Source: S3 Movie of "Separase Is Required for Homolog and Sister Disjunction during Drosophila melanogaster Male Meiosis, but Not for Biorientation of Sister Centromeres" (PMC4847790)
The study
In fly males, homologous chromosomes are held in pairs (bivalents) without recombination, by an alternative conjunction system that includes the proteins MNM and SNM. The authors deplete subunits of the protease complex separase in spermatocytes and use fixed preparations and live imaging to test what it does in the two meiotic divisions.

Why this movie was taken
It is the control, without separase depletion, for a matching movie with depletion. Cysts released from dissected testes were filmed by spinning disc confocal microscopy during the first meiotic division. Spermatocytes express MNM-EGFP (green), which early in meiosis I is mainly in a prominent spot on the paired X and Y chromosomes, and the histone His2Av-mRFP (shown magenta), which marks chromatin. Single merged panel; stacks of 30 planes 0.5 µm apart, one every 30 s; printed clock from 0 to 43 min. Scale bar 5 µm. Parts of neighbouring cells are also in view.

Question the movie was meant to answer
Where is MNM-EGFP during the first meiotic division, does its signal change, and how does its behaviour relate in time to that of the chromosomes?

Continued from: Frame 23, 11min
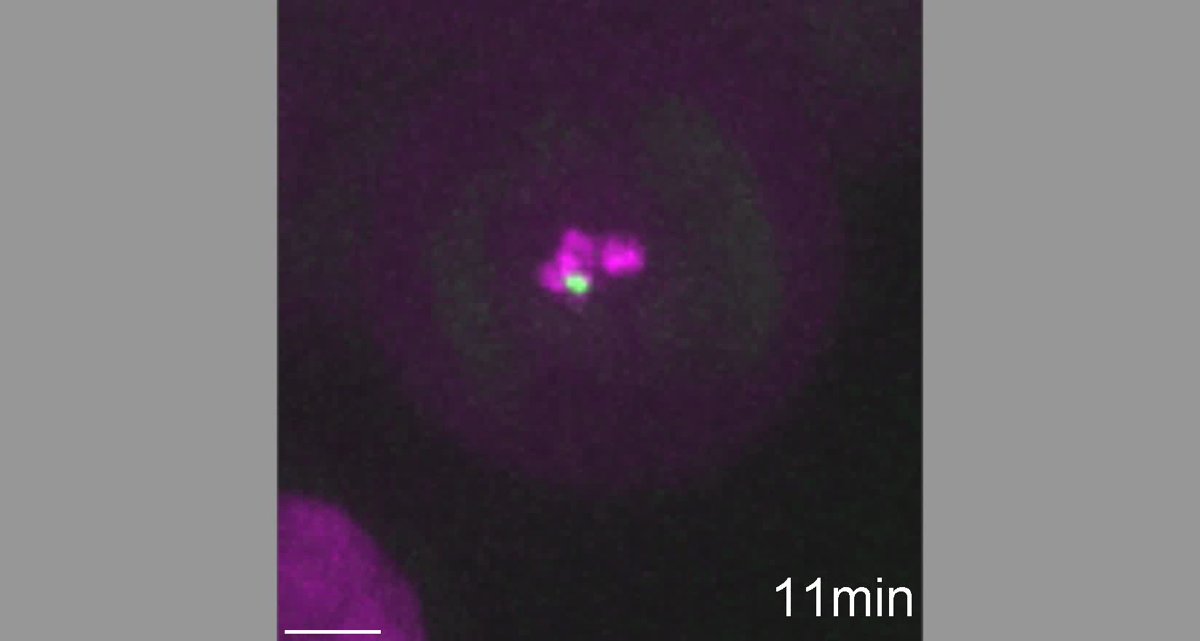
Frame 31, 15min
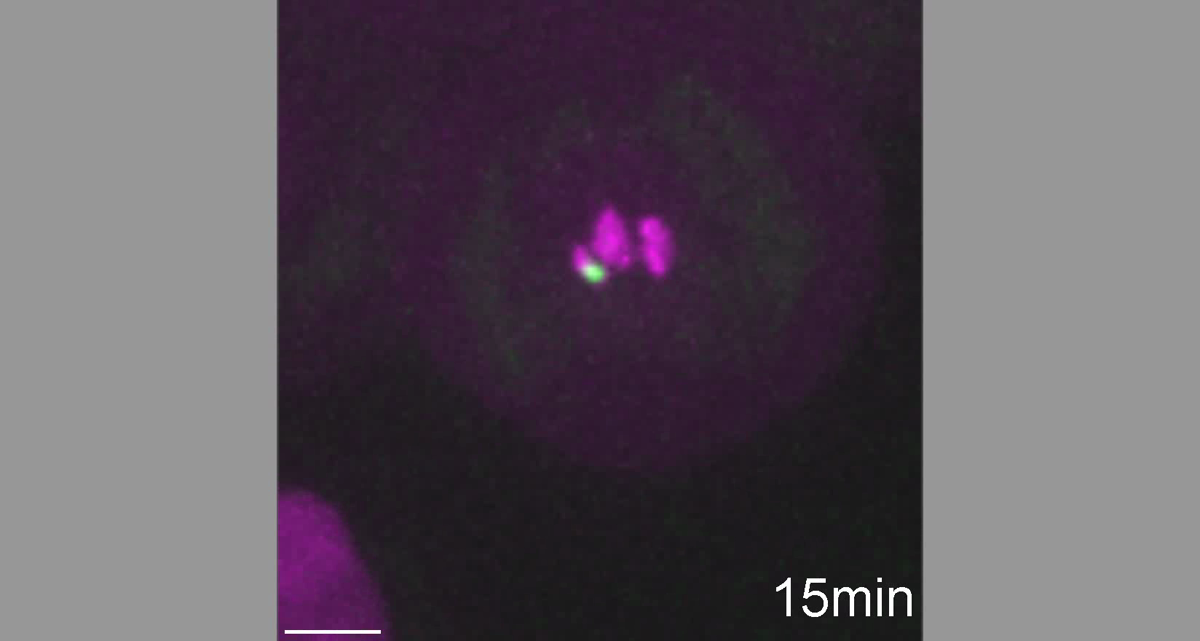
The autosomal bivalents have turned to lie parallel, probably because opposing spindle poles now pull on each pair: bi-orientation, as metaphase I approaches. The outer autosome changed from a rounded or crosswise lobed mass into a narrow body about 3 µm long beside the similarly elongated inner one. Both long axes run with the faint crescents likely to flank the spindle, as bivalents stretched between poles would. They lengthen as whole bodies and do not split, so this is tension or rotation rather than homologue separation. Their spacing widened slightly, then closed to just over 2 µm, a steadier arrangement than the earlier excursions. A tiny chromatin dot beside the inner autosome may be the fourth chromosome.

The X–Y bivalent moved from beneath the inner autosome to its outer side, completing a row of three. MNM-EGFP stayed at the end of its visible chromatin as one bright spot, paler only where they overlap. Conjunction probably holds under pull, with no sign yet of anaphase.

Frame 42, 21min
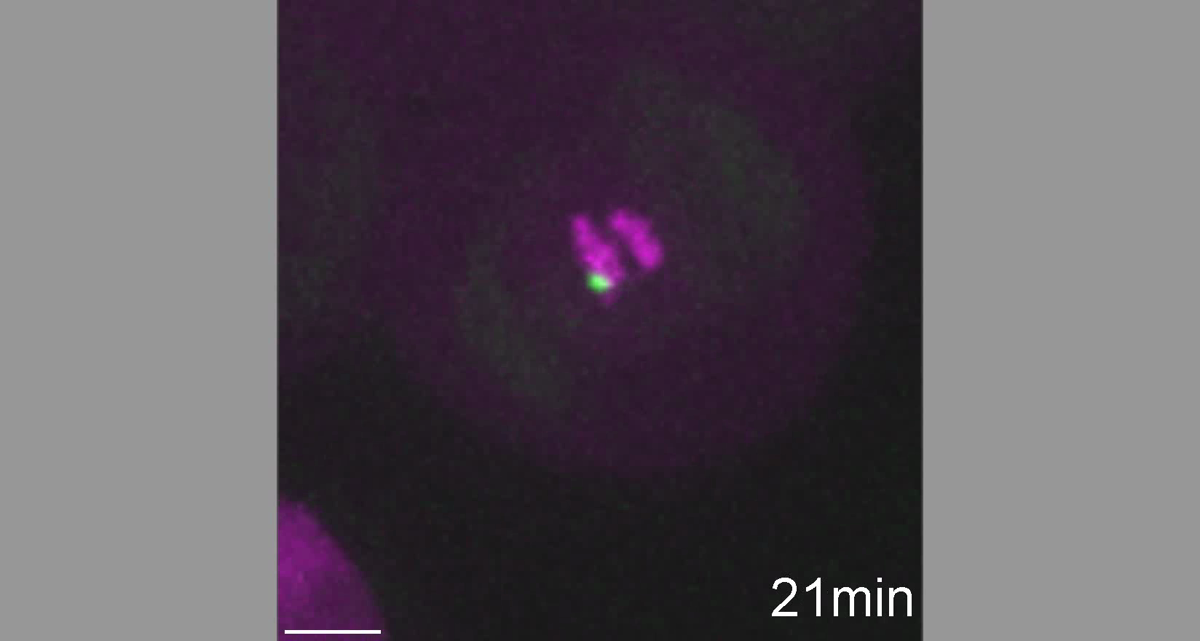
The autosomal bivalents hold a steady parallel arrangement, which strengthens the case for bi-orientation near metaphase I. For about 6 minutes they stayed roughly 2–2.5 µm apart, with none of the earlier 3–4 µm excursions. Both turned gradually by some 20–30°, and the faint flanking crescents turned the same way. This shared rotation suggests that the whole spindle turned with its attached bivalents. Each autosome remains an elongated body with no division into two halves, so homologues have not separated.

The X–Y bivalent is less settled, so the row of three noted at 15 min was temporary. Its visible chromatin first swung outward, with MNM-EGFP between it and the inner autosome, then folded back by about 20 min and largely merged with that autosome, probably by pivoting or tilting. That overlap may make the inner autosome look longer. MNM-EGFP remains one bright spot, now at the autosome's end with faint chromatin beyond it. Conjunction probably persists, with no sign of anaphase.

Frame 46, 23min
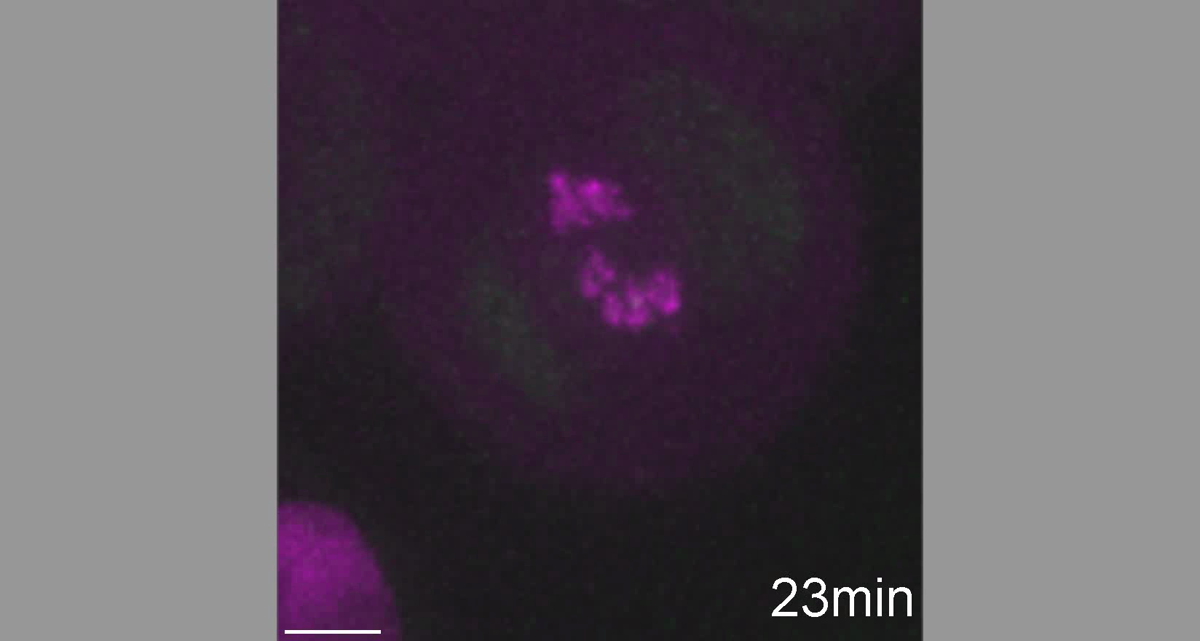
Anaphase I begins: the homologues let go and move toward opposite poles, just as MNM leaves the X–Y bivalent. The outer autosome divides first across its long axis, its halves already about 3 µm apart while MNM-EGFP is still a bright compact spot. By 22 min the inner autosome has divided too, and by 23 min the two main chromosome sets lie about 6 µm apart. This split along the presumed spindle axis confirms the bi-orientation inferred earlier.

The X–Y link gives way slightly later. At 22 min MNM-EGFP is drawn into a short rod along the spindle axis with roughly half its signal, then within 30 s is a faint streak, and by 23 min only a speck remains in one set. A small chromatin lobe appears at the end of that streak, pulled out between the sets; it is probably the X leaving the Y, as the Y carries little His2Av-mRFP in other work (PMC5957430). MNM therefore seems to stretch under pull as it is lost, which has also been seen when it is overexpressed (PMC6538143). The loss is too fast for bleaching, and no spots travel to both poles, so MNM is dispersed or degraded rather than shared out.

The timing fits separase activation. In other work separase cuts the partner protein UNO to free the homologues (PMC7529252); this movie does not report the cleavage.

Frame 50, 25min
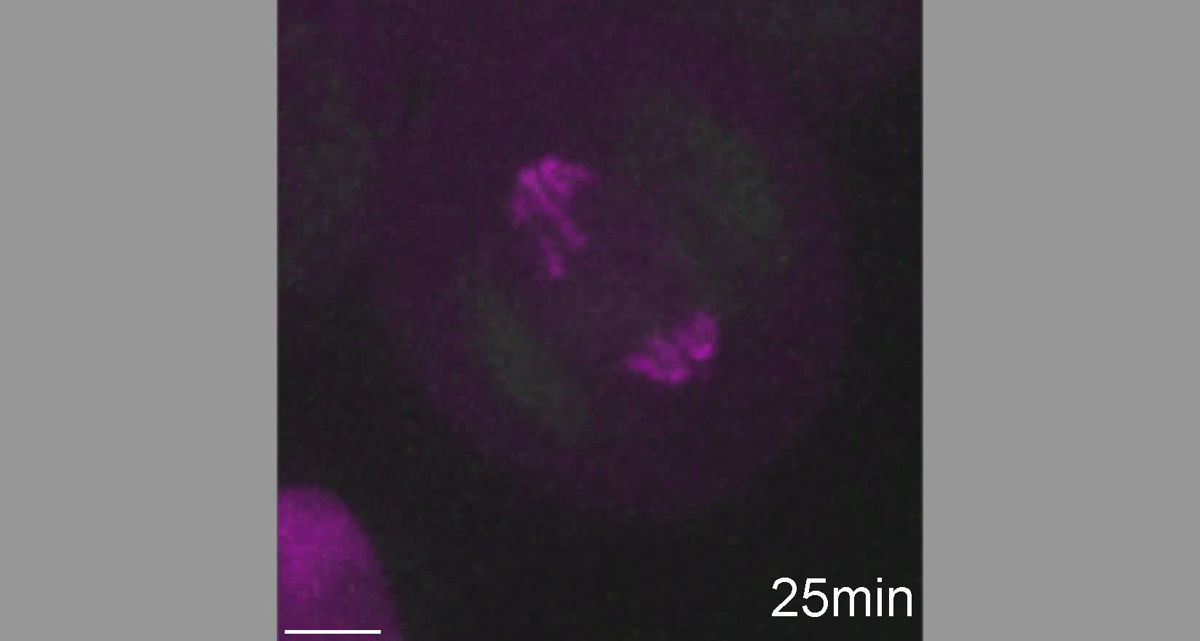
Anaphase I is in full swing: with conjunction gone, the spindle carries the homologues apart. The main chromosome sets move from about 6 to 11 µm apart in two minutes, fastest in the first half minute. The cell outline barely lengthens, so the pull toward the poles and spindle elongation both remain possible causes.

One chromosome lags. The lobe that emerged beside the fading MNM streak now stands alone between the sets, resolves into two parallel rods and follows the upper set, closing the visible gap until its strands trail from that set. The rods are probably sister arms that have lost arm cohesion while their centromeres lead. Its origin at the X–Y bivalent makes it most likely the X, whose His2Av-mRFP lies mainly in its long arm; its nearly unlabelled Y partner would be hard to see in the other set. X–Y separation often lags slightly behind the autosomes in normal meiosis I (PMC5957430), so this need not be an error. No marker here proves the identity.

The last trace of MNM-EGFP disappears within the first half minute, with none on the laggard or at either pole. MNM loss thus precedes most of the poleward movement, as expected if it releases the homologues.

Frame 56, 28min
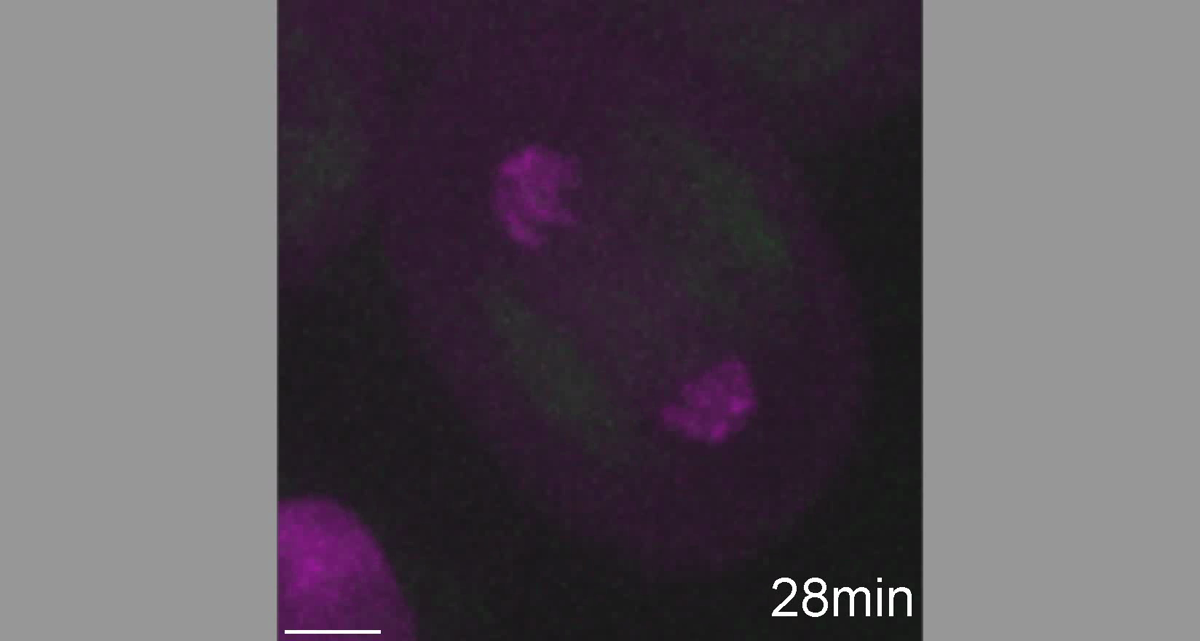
Late anaphase I is under way, with the homologue sets moving apart more slowly but steadily, from about 11 to 14.5 µm in 3 minutes, roughly half the previous speed. The cell now lengthens along the same axis, changing from nearly round to oval. This favours spindle elongation (anaphase B), which the earlier phase could not distinguish from poleward pulling, although poleward movement may still contribute. No cleavage furrow is evident. The faint flanking crescents become longer and straighter, as mitochondria or membranes along a stretching spindle would.

The laggard has caught up: its two rods draw into the upper set over the first minute or so, leaving only short trailing tips. Its delay was therefore resolved, with no chromatin bridge left between the sets.

Both sets become rounder and their arms less distinct as the chromosomes gather near the poles. Each set spreads over about a third more area while His2Av-mRFP dims in proportion, its summed signal hardly changing. The neighbouring nucleus does not dim, so bleaching is unlikely, and early decondensation is the more likely reading, although chromosomes spreading apart could add to it.

MNM-EGFP does not reappear on either set, which fits lasting loss from chromosomes rather than a brief release, though it cannot distinguish degradation from dispersal.

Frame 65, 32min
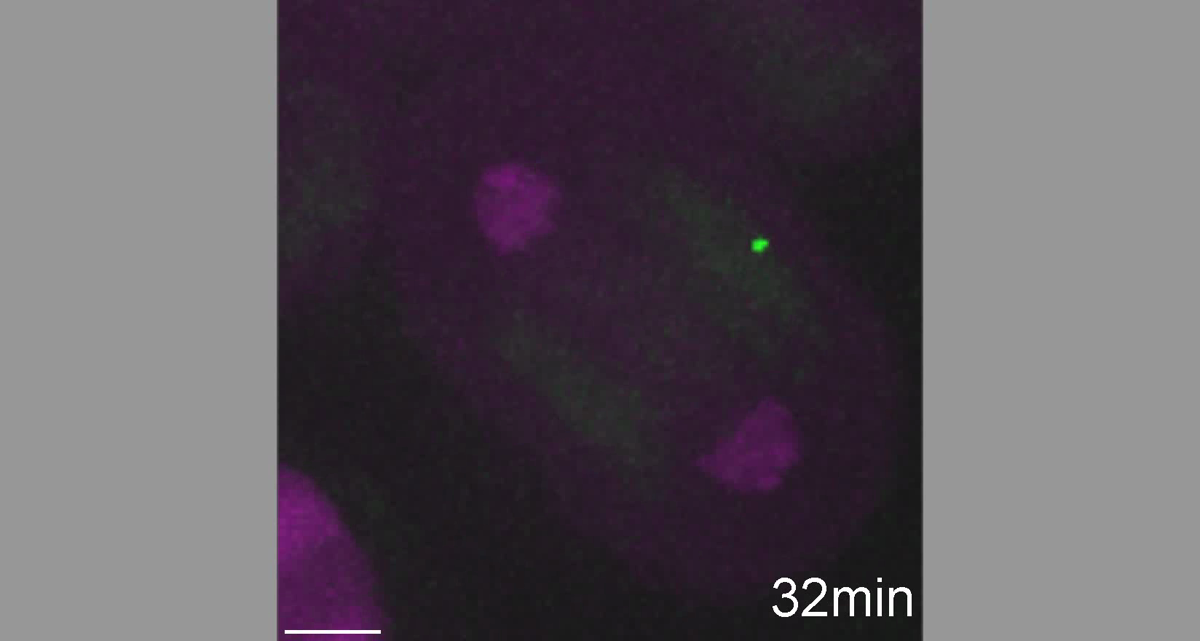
The cell remains in late anaphase I, as spindle elongation goes on carrying the homologue sets apart while each set merges into a single smooth mass. The sets separate from about 14.5 to 18 µm in roughly 4.5 minutes, a little over half the speed of the previous interval, as the cell continues to lengthen. The flanking crescents stay between them and follow the same axis, again favouring spindle elongation. No definite cleavage furrow is visible.

The trailing arm tips withdraw in the first minute or so, and the strands within each set then blur. The upper set keeps its size and His2Av-mRFP level, so it is not visibly loosening further; most of the spreading came before 28 min. The lower set dims and broadens somewhat, which could be continued decondensation, tilt or a change of depth. Smoother outlines with little change in size suggest that the chromosomes are now packed together as one mass.

MNM-EGFP remains undetectable on both sets. A sharp, bright dot appears at 32 min alone, over a crescent and away from chromatin. Its abruptness resembles the earlier detector events, so it is not good evidence for MNM returning or re-forming a cluster.

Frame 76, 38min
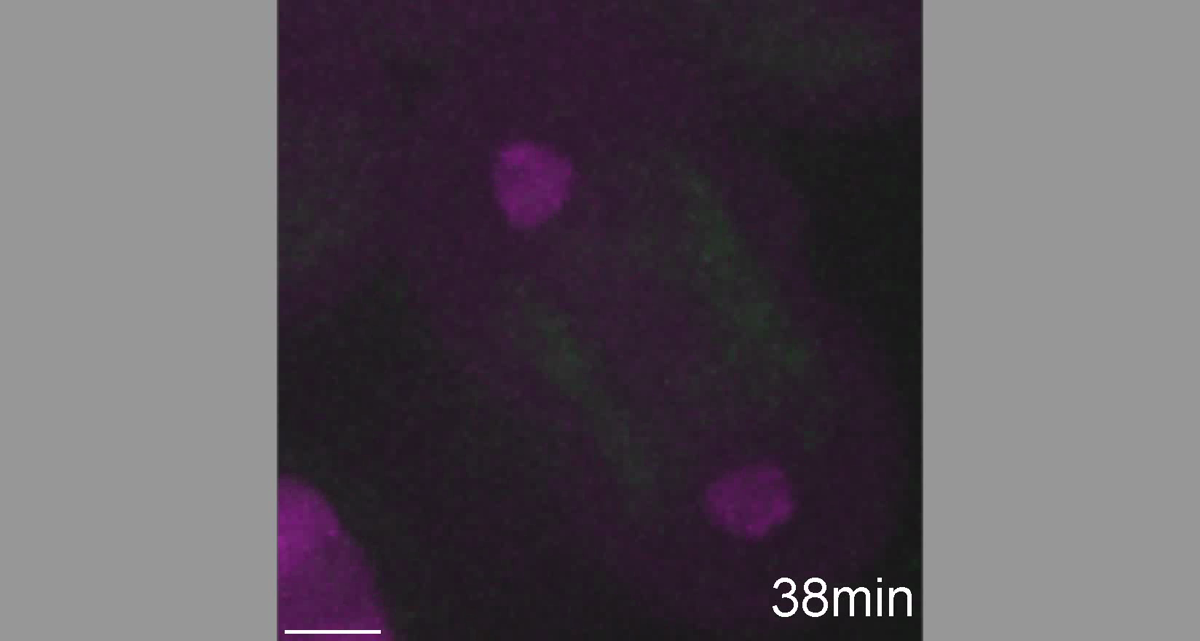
The cell enters telophase I: spindle elongation is tailing off and the first sign of a cleavage furrow appears. The sets part from about 18 to 20 µm in roughly 6 minutes, about half the earlier rate. Their axis turns by around 10° and the flanking crescents turn with it while becoming longer and narrower, so the spindle and the material along it probably move as a unit.

From about 36 min the exposed cell edge flattens and then indents roughly midway between the sets, and by 38 min the dent is plain. It lies across the spindle axis, where an early furrow would form; on the other side the outline is too faint against neighbouring cells to judge. In other work the start of furrowing is used to mark telophase I (PMC5957430).

His2Av-mRFP chromatin loses its remaining corners, forming smoother bodies that keep nearly the same area and overall signal as before. Neither strong compaction nor nuclear swelling is therefore evident; each homologue set is simply settling into one rounded mass.

The bright dot from 32 min is gone by 33 min, supporting a detector event. MNM-EGFP remains undetectable on both sets some 15 minutes after its loss, so neither set visibly regains it during exit from meiosis I.

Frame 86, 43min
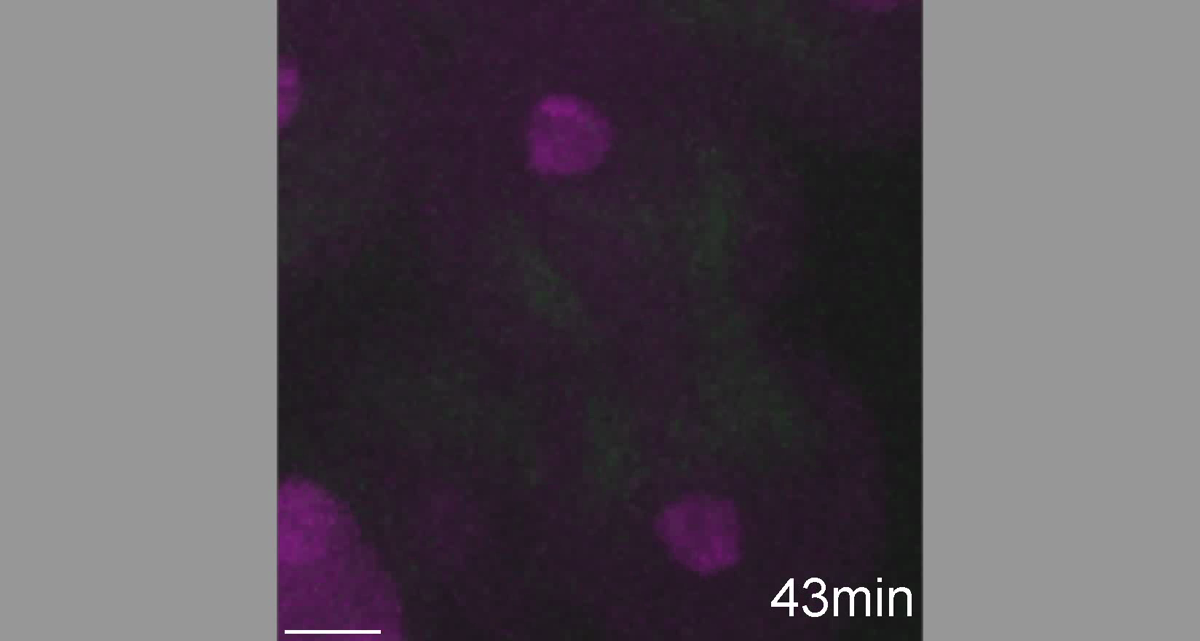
The cell is in telophase I and its cleavage furrow is closing in: cytokinesis is under way. The dent seen at 38 min sharpens into a deep notch midway between the homologue sets, and from about 40 min the opposite edge narrows as well, so two rounded daughters can be made out. On the clearer side the edge moves in by about 2–3 µm. The flanking crescents respond: one breaks into two parts near the middle and the other bends inward there. Mitochondria, whose autofluorescence outlines the furrow in other work (PMC5957430), would do this as they are squeezed and shared between daughters. Full separation is not visible.

The sets continue to part slowly, from about 20 to 22 µm, as their axis turns roughly 15°. Their chromatin becomes rounder without clearly swelling, with a brighter patch in the upper set, probably heading toward a compact interkinesis nucleus.

MNM-EGFP stays undetectable on both sets, 20 minutes after its loss. In this cell, then, MNM holds as one X–Y spot until anaphase I begins, stretches and vanishes within about two minutes as the X and Y are pulled apart. That timing suits separase-dependent removal, but only the depletion movie can test the cause.

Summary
Fly spermatocytes lack crossovers, so an MNM/SNM-based conjunction holds homologues together until opposing spindle pulls are balanced; homologues then separate while sister chromatids probably stay joined at centromeres. From 0 to about 11 min, this cell was in prometaphase I. Its bivalents gathered by 3–4 min, but one autosome left and returned between 7 and 9 min, as expected while attachments are being corrected. By 15–21 min the two large autosomal bivalents lay parallel, probably bi-oriented, although the X–Y bivalent still swung. MNM-EGFP stayed a single X–Y spot throughout. Between 21 and 23 min the autosomes divided and MNM-EGFP stretched and faded. A laggard, probably the X, then joined its set. Chromosome sets were about 11 µm apart by 25 min and 14.5 µm by 28 min, as the cell lengthened, favouring spindle elongation. A furrow appeared at about 36–38 min and cut in deeply by 43 min, when the rounded sets were 22 µm apart.

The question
The movie answers where MNM is and when it changes clearly, and the causal relation only partly. MNM-EGFP is one X–Y spot from 0 to 21 min (frames at 0, 4 and 9 min), with paling only where chromatin overlaps. It is still bright when the first autosome divides, is drawn out along the spindle axis at about half its signal at 22 min, is a speck by 23 min and is absent at 25 and 43 min. Loss thus coincides with anaphase onset and precedes most poleward movement. X–Y separation was probably seen as the laggard leaving the stretched spot. Autosomal MNM was undetectable. Degradation cannot be told from dispersal. Separase dependence is not tested in this cell; in the matching depletion movie a spot is still visible about 15 minutes after the chromatin starts to be drawn out, and other work reports that separase cleaves UNO, a partner of MNM (PMC7529252).

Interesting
1. The first autosome divides while the X–Y spot is still bright, and the spot stretches before it goes. Bivalents may release in sequence, or a large MNM cluster may take longer to clear. The order is clear here and matches other cells, where the MNM dot starts to fade as autosomes begin rapid poleward movement and the sex chromosomes lag slightly (PMC7529252); why is open. Faster imaging with X, Y and autosomes tagged separately would test this.

2. One chromosome lags at 23–25 min, then joins its set by 28 min as two parallel rods. It emerges where the MNM spot was stretched, so it is probably the X, released last from its strong link to the Y; a merotelic attachment or simply long arms could also delay it. The delay is clear, the identity likely but unproven. Kinetochore and microtubule markers with chromosome-specific labels would separate these options.

3. Faint crescents in the EGFP channel flank the chromosomes, turn and lengthen with the division axis, and bend or break at the furrow by 43 min. Similar crescents appear in the paper's movie with a centromere EGFP marker instead of MNM-EGFP, so they are unlikely to be MNM. Mitochondrial autofluorescence, used elsewhere to follow the furrow in these cells (PMC5957430), is the likely source. Imaging without any EGFP, using mitochondrial, ER and tubulin markers, would confirm it.

